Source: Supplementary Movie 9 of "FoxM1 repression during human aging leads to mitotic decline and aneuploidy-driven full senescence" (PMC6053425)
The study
The authors culture skin (dermal) fibroblasts from human donors of different ages, at low passage, and examine how the cells divide, how accurately chromosomes are shared out, and how this relates to cell senescence.

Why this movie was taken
It is one of a set in which single fibroblasts from an 87-year-old donor are followed through mitosis and one daughter cell is then tracked to learn its fate. No drug treatment is mentioned. Cells express H2B-GFP, a histone label showing chromatin (nuclei and chromosomes), displayed in grey. Widefield microscopy, 20x dry objective, one image every 5 min; the experiment ran 72 h, but the printed clock (hours:minutes) here runs from "00:0-60" (apparently 60 min before zero) to 24:00. Some frames are repeats, so the picture may pause. The asterisk (*) marks the followed cell; only one daughter is tracked. White lines are the seams between stitched neighbouring fields. The scale bar is unlabelled; it is 30 µm in the matching figure frames.

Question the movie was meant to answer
How does the marked cell's chromatin behave over time, and what becomes of the tracked daughter cell?

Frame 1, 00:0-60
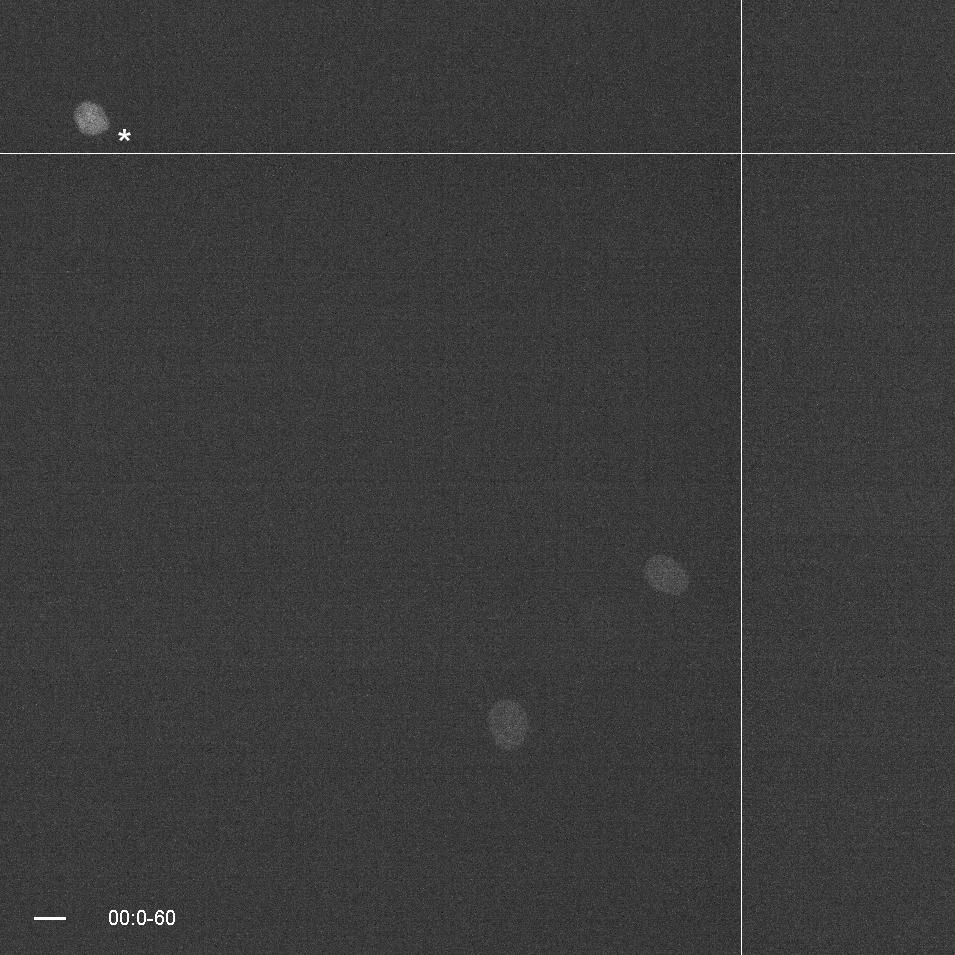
These are dermal fibroblasts from an 87-year-old donor, and H2B-GFP, built into their nucleosomes, makes only the chromatin visible; the cytoplasm, spindle and nuclear envelope are unlabelled. In a normal division, a fibroblast replicates its DNA, condenses it into chromosomes, attaches sister chromatids to opposite spindle poles, and separates them only when the spindle checkpoint is satisfied. Each daughter then rebuilds a nucleus around a full chromosome set. In other work on fibroblasts from elderly donors, anaphases with lagging chromosomes and micronuclei are more frequent than in neonatal cells [PMC7202060]; a micronucleus is a small separate chromatin body that can form around a chromosome left behind at anaphase. Mis-segregation can also push a daughter toward p53-dependent arrest and senescence. The experiment follows one division and then one daughter, to connect the quality of segregation with what the cell does next.

For now the marked cell is still undivided: its chromatin forms a single compact, rounded mass with no metaphase plate, and no micronucleus can be seen beside it. It is smaller and brighter than the two smooth, oval interphase nuclei elsewhere, and faintly grainy. With the clock apparently 60 min before zero, that probably means late G2 or early prophase condensation, though higher H2B-GFP expression could also explain the brightness. The clearly labelled nuclei are far apart, but cells differ widely in H2B-GFP level: a third, barely visible nucleus lies beside the upper dim neighbour. Other weakly labelled or unlabelled cells could go unseen, so the true cell density, and any restraint by crowding, can't be judged.

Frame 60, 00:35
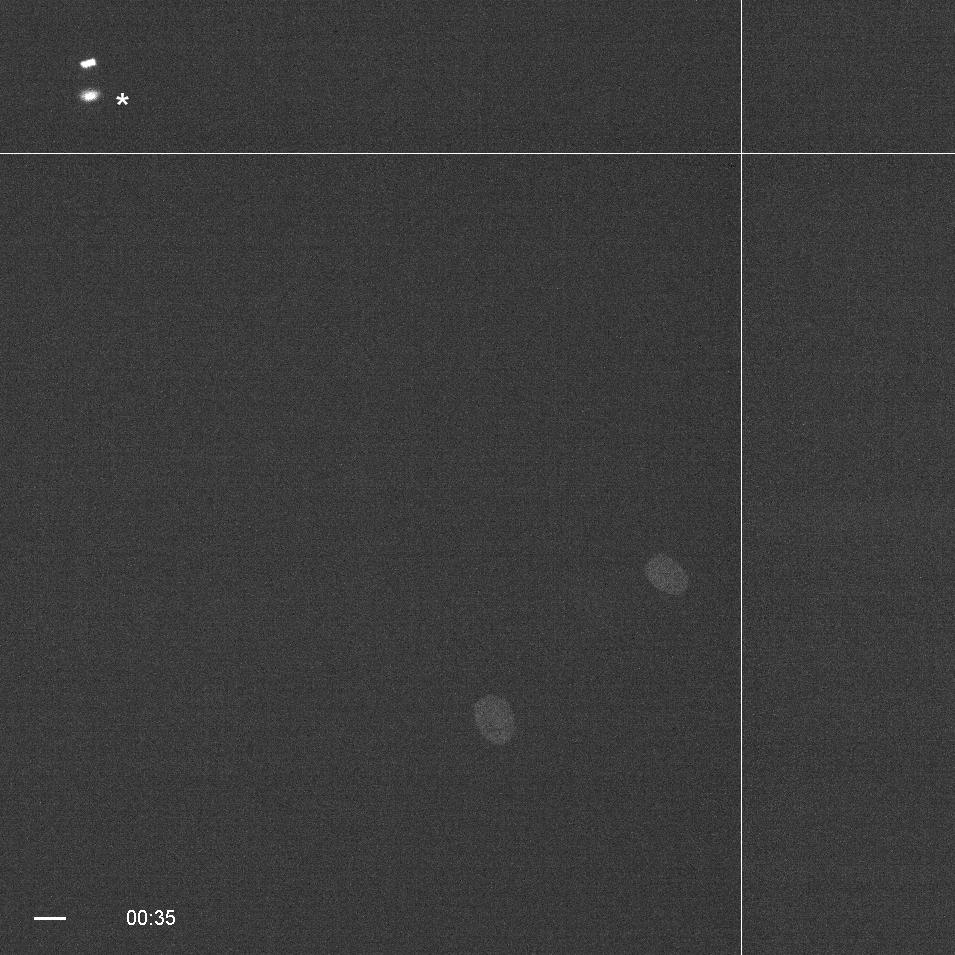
The marked cell has gone through mitosis and split its chromosomes into two sets. Its chromatin became coarser and grainier by ten minutes before zero, so condensation was well under way, which favours late G2 over prophase for the opening frame. At zero, labelled NEB (nuclear envelope breakdown), the chromosomes form a compact ring with a dim centre, typical of prometaphase chromosomes arranged around a young spindle. They then congress: a small chromatin tag still sticks out of the mass at 00:10, and by 00:25 the chromosomes form a compact metaphase bar with nothing resolved outside it. Anaphase is labelled at 00:30. Roughly 30 min is therefore enough for the chromosomes to attach, align and satisfy the spindle checkpoint, after which APC/C presumably triggered separase to cut cohesin; a long checkpoint arrest is ruled out.

Over the next 5 min the two sets move much farther apart, probably by spindle elongation as well as pulling toward the poles. No bridge or lagging chromatin is visible between them, though a single stray chromosome could escape this resolution. The tracked daughter's blurrier mass may simply be out of focus. The neighbouring cells remain in interphase.

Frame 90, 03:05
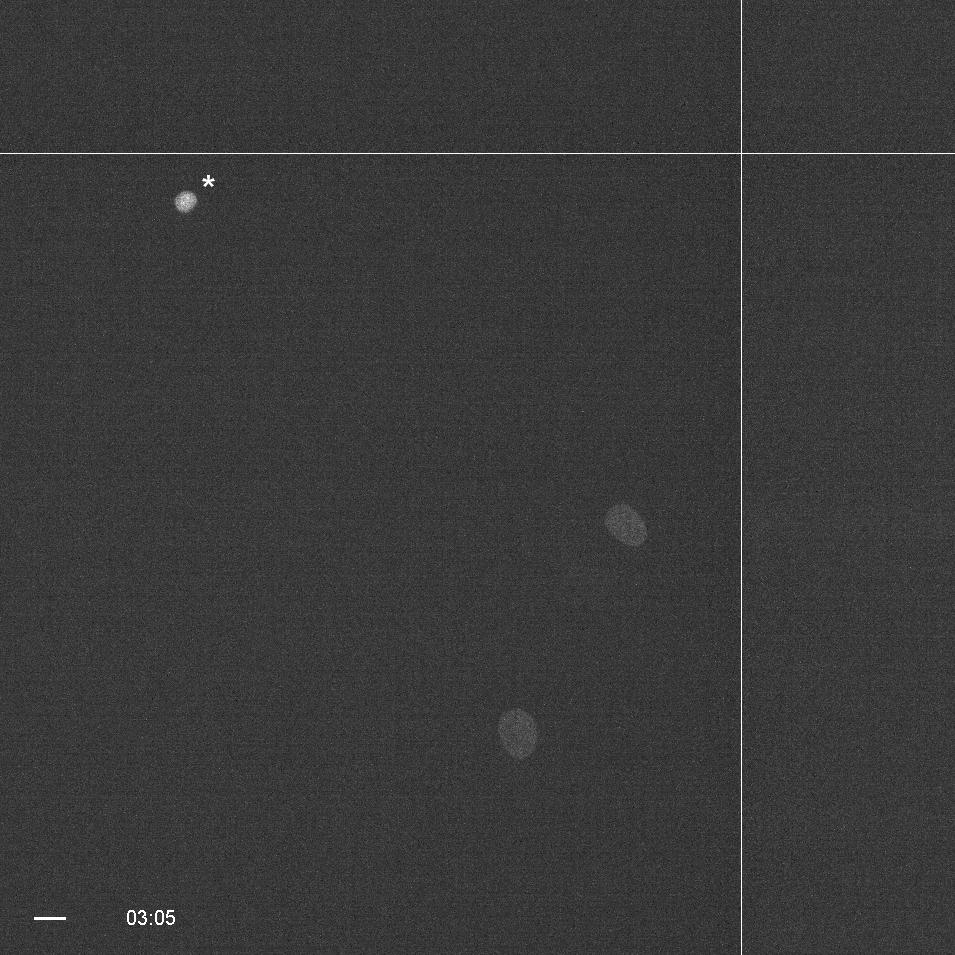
The daughters have left mitosis and are rebuilding interphase nuclei. Between 00:35 and 01:50, the compact anaphase masses swell, dim and become rounder as H2B-GFP-labelled chromatin decondenses, presumably within new envelopes importing protein. Before they do so, the two sets carry nearly equal total H2B-GFP signal, as expected for an even split. By 03:05 the tracked nucleus is round and faintly grainy, still about half as wide as its neighbours' nuclei, which fits early G1. It looks brighter after crossing the seam, but this is a difference between fields, not recondensation: where the fields overlap, the same nucleus is imaged twice at once and is clearly brighter in the second.

The sister nuclei first come back together by 01:25, probably as the spindle disassembles and the daughters respread while still joined near the midbody. They then separate: the sister moves away, reaches the edge of the view by 02:30 and is gone by 02:50, while the tracked cell migrates the opposite way by several nuclear diameters, suggesting working adhesion and motility.

The extra body at the seam is the tracked nucleus duplicated by overlapping fields. No separate micronucleus is resolved, consistent with grossly clean segregation, though aneuploidy remains possible.

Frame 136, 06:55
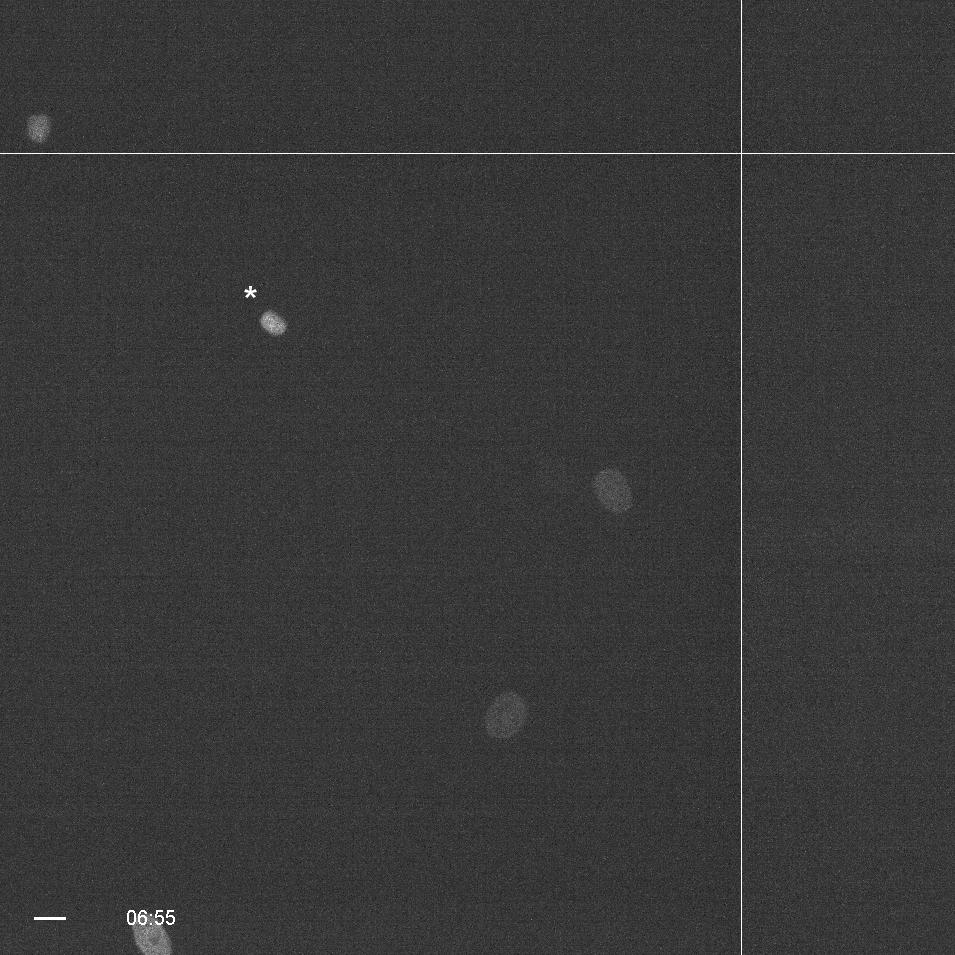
The tracked daughter is in early interphase, probably G1: a motile cell whose nucleus is steadily enlarging. Between 03:05 and 06:55 its nucleus changes from round to a clearly larger oval, with about a third more projected area, probably as protein import continues and the spreading cell's cytoskeleton flattens and stretches it. It remains much smaller and brighter than the two original neighbours, with faintly grainy chromatin. The chromatin does not recondense or fragment, and no micronucleus appears.

The cell travels in bursts: it swings about one nuclear length out and back by 04:00, advances more than two lengths by 04:50, slips back slightly and nearly stalls until about 06:15, then advances again. This fits cycles of protrusion, adhesion and rear release, with polarity not yet stable, and argues against an early motility defect. It says nothing yet about senescence, because a G1 cell and a newly arrested one would look alike this soon after mitosis.

Two other nuclei enter the view. The smaller one is probably the returning sister: it comes in from about 04:05 at the same corner of the view where the sister left, with a similar size and brightness, and stays many nuclear lengths from the tracked daughter. It was out of sight for over an hour, so this can't be confirmed. The larger one has dark areas that are probably nucleoli.

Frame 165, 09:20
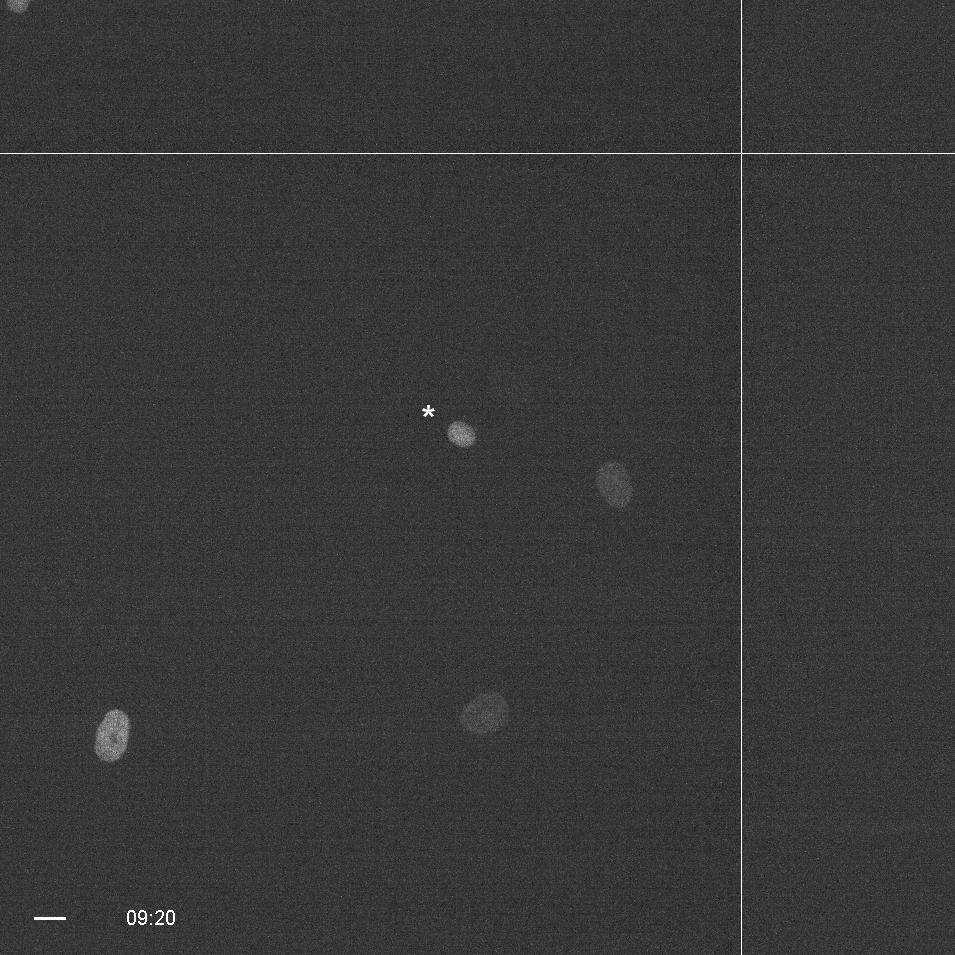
The tracked daughter has switched from stop-start travel to sustained, directed migration while staying in interphase, most likely G1. Its nucleus follows a nearly straight path of about eight of its own lengths in the direction of the dim neighbour, without stalling and with its fastest stretch between about 08:10 and 08:55. Such persistence suggests stable front-rear polarity, with protrusion and rear retraction coordinated, although the cytoplasm is unseen. The two dim neighbours stay almost in place, so this is not field drift. A very faint, weakly labelled nucleus moves away from the upper dim neighbour as the tracked one approaches, and by 09:20 the two are only about two and a half tracked-nucleus lengths apart.

By 09:20 the tracked nucleus is slightly rounder, dimmer and about a fifth larger in projected area. The neighbours' signal hardly fades, so bleaching is not the main cause; continued growth and flattening, which spread the same chromatin over more area, explain it better, though focus may contribute. No micronucleus, fragmentation or recondensation appears.

The bright, larger nucleus also migrates steadily and turns its long axis, so motility is not limited to the new daughter. The smaller nucleus moves off and is nearly out of view, leaving its identity as the sister unconfirmed. Nothing here yet separates cycling from arrest.

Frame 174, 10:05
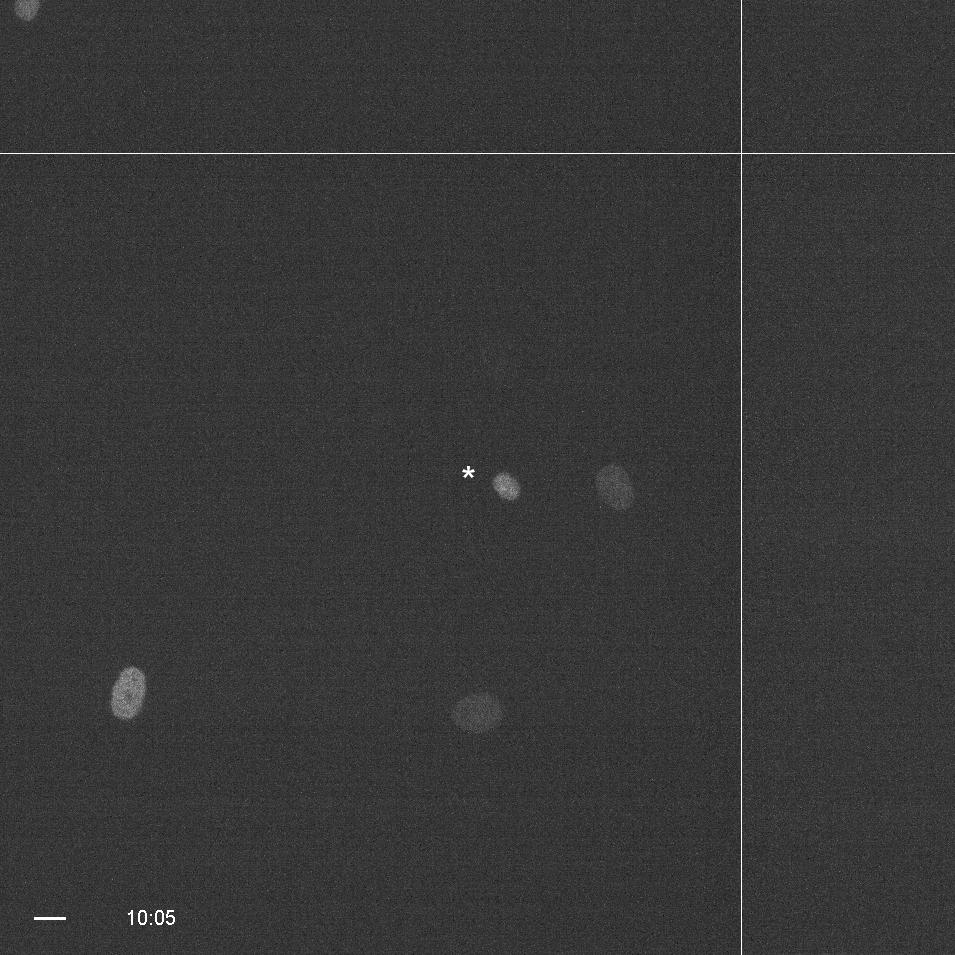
The tracked daughter keeps migrating through interphase, still most likely in G1, but it changes heading. Its nucleus advances about two and a half of its own lengths in 45 min without a clear stall, close to its average pace over the previous interval. It becomes slightly more oval, with its long axis turning toward the new direction of travel. Actomyosin tension along the polarized cell body, passed to the nucleus through LINC complexes, could do this, though neither is visible here.

The turn begins as a very faint, weakly labelled nucleus passes at its closest, about two and a half tracked-nucleus lengths away at 09:20-09:30. The two then move apart in roughly opposite directions. Contact between their unseen cell bodies, with contact inhibition of locomotion, could explain this, but a spontaneous turn would look the same. The path now runs obliquely past the dim neighbour rather than straight at it, so attraction to that cell need not be the cause.

The larger bright nucleus slows after about 09:50, so each cell appears to set its own motility rhythm. The tracked chromatin shows no micronucleus, fragmentation or recondensation, and its nucleus does not measurably enlarge over these 45 min. H2B-GFP cannot report DNA replication, so S-phase entry and arrest both remain untested.

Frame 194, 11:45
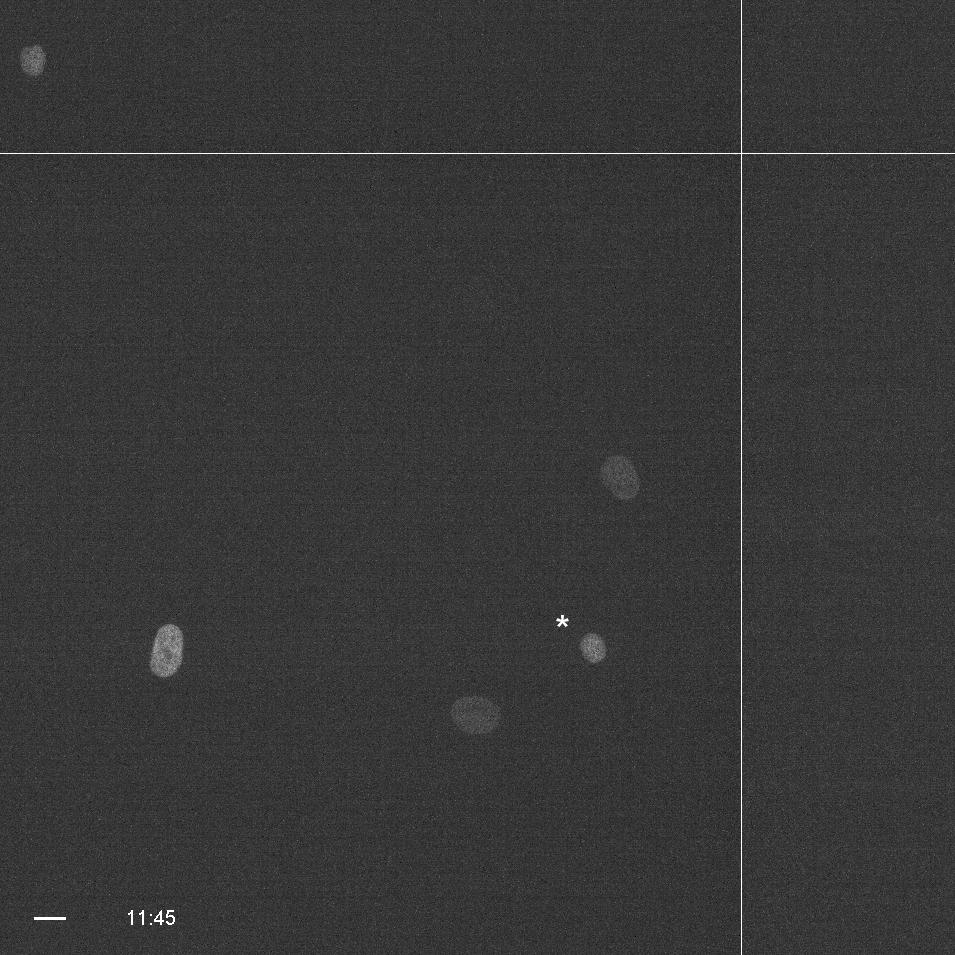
The tracked daughter is still in a migratory interphase state about 11 h after anaphase. It moves another six or so nuclear lengths in 100 min at nearly the same pace as before, with no clear stall, so its polarity has now lasted for hours. Its nucleus stays slightly oval, with the long axis roughly following the steeper heading.

The cell passes the dim neighbour and leaves it behind. Their nuclei stay about three tracked-nucleus lengths apart even at their closest, which weakens attraction to that neighbour as the explanation. The very faint cell retreats the opposite way throughout, so both have kept the headings they took after passing each other. Contact inhibition by either cell could account for the curve, but without visible cell edges a spontaneous turn is equally plausible.

The larger bright nucleus advances only about one of its own lengths. A small nucleus of similar size to the tracked one comes further into view at the far edge; it may be the sister, but this remains unproven.

The tracked nucleus enlarges only slightly, by about 5%, with no recondensation or micronucleus. G1 is still likely, though S-phase entry would be invisible with this label, and motility alone cannot exclude early arrest.

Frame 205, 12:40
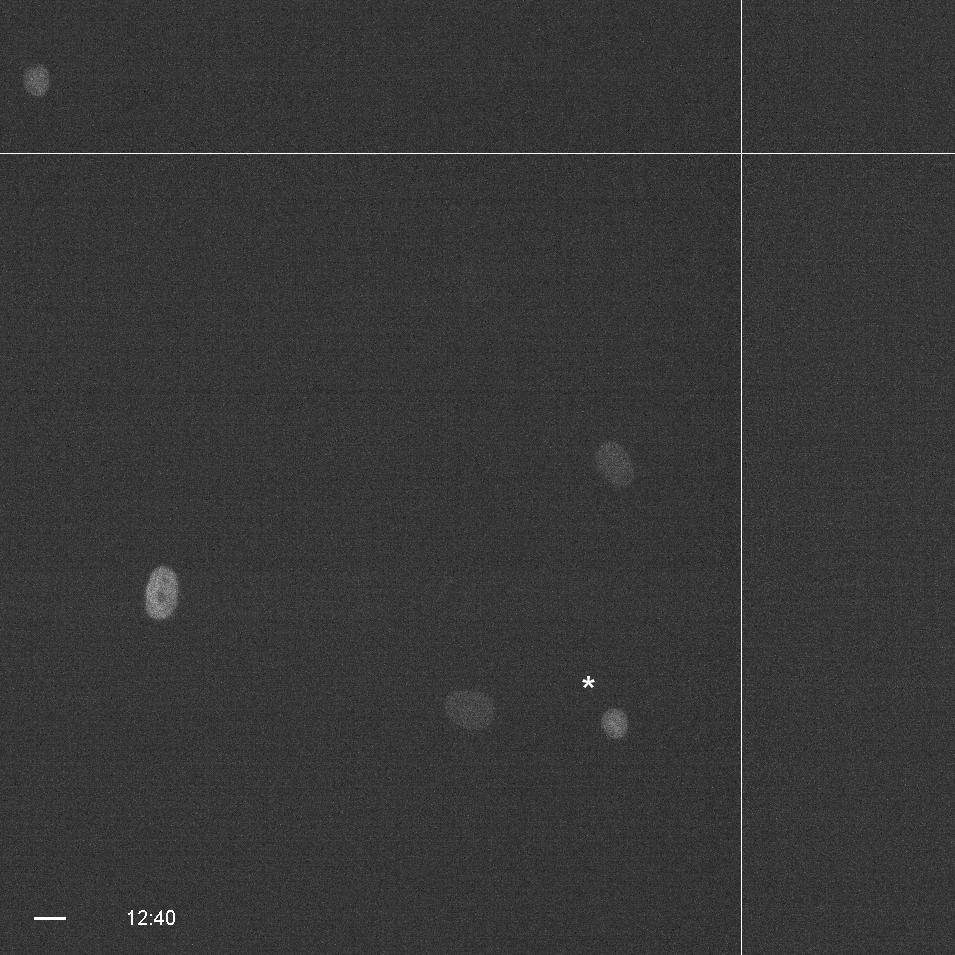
The tracked daughter keeps migrating in interphase, but its long directed run begins to ease. Its nucleus covers about two and a half of its own lengths in 55 min, always with the same heading. The pace is steady until about 12:20, then falls by roughly a third without a stall. Because the slowing comes without a turn, front-rear polarity probably persists while protrusion or rear release becomes less effective; one such dip could equally be ordinary variation in motility.

The cell draws level with the second dim neighbour, keeping more than four tracked-nucleus lengths between their nuclei. It does not turn toward or away from that cell, so no guidance by it is evident.

The larger bright nucleus moves in the opposite direction, about twice as fast as before, so the cells still move independently. The possible sister travels less than one nuclear length.

The tracked nucleus is smooth and oval and still creeping up in size, now nearly twice the projected area it had at 03:05, with no micronucleus or recondensation. Slow enlargement fits a cell growing through G1 or already in S phase, but flattening would do the same and early arrest is not excluded.

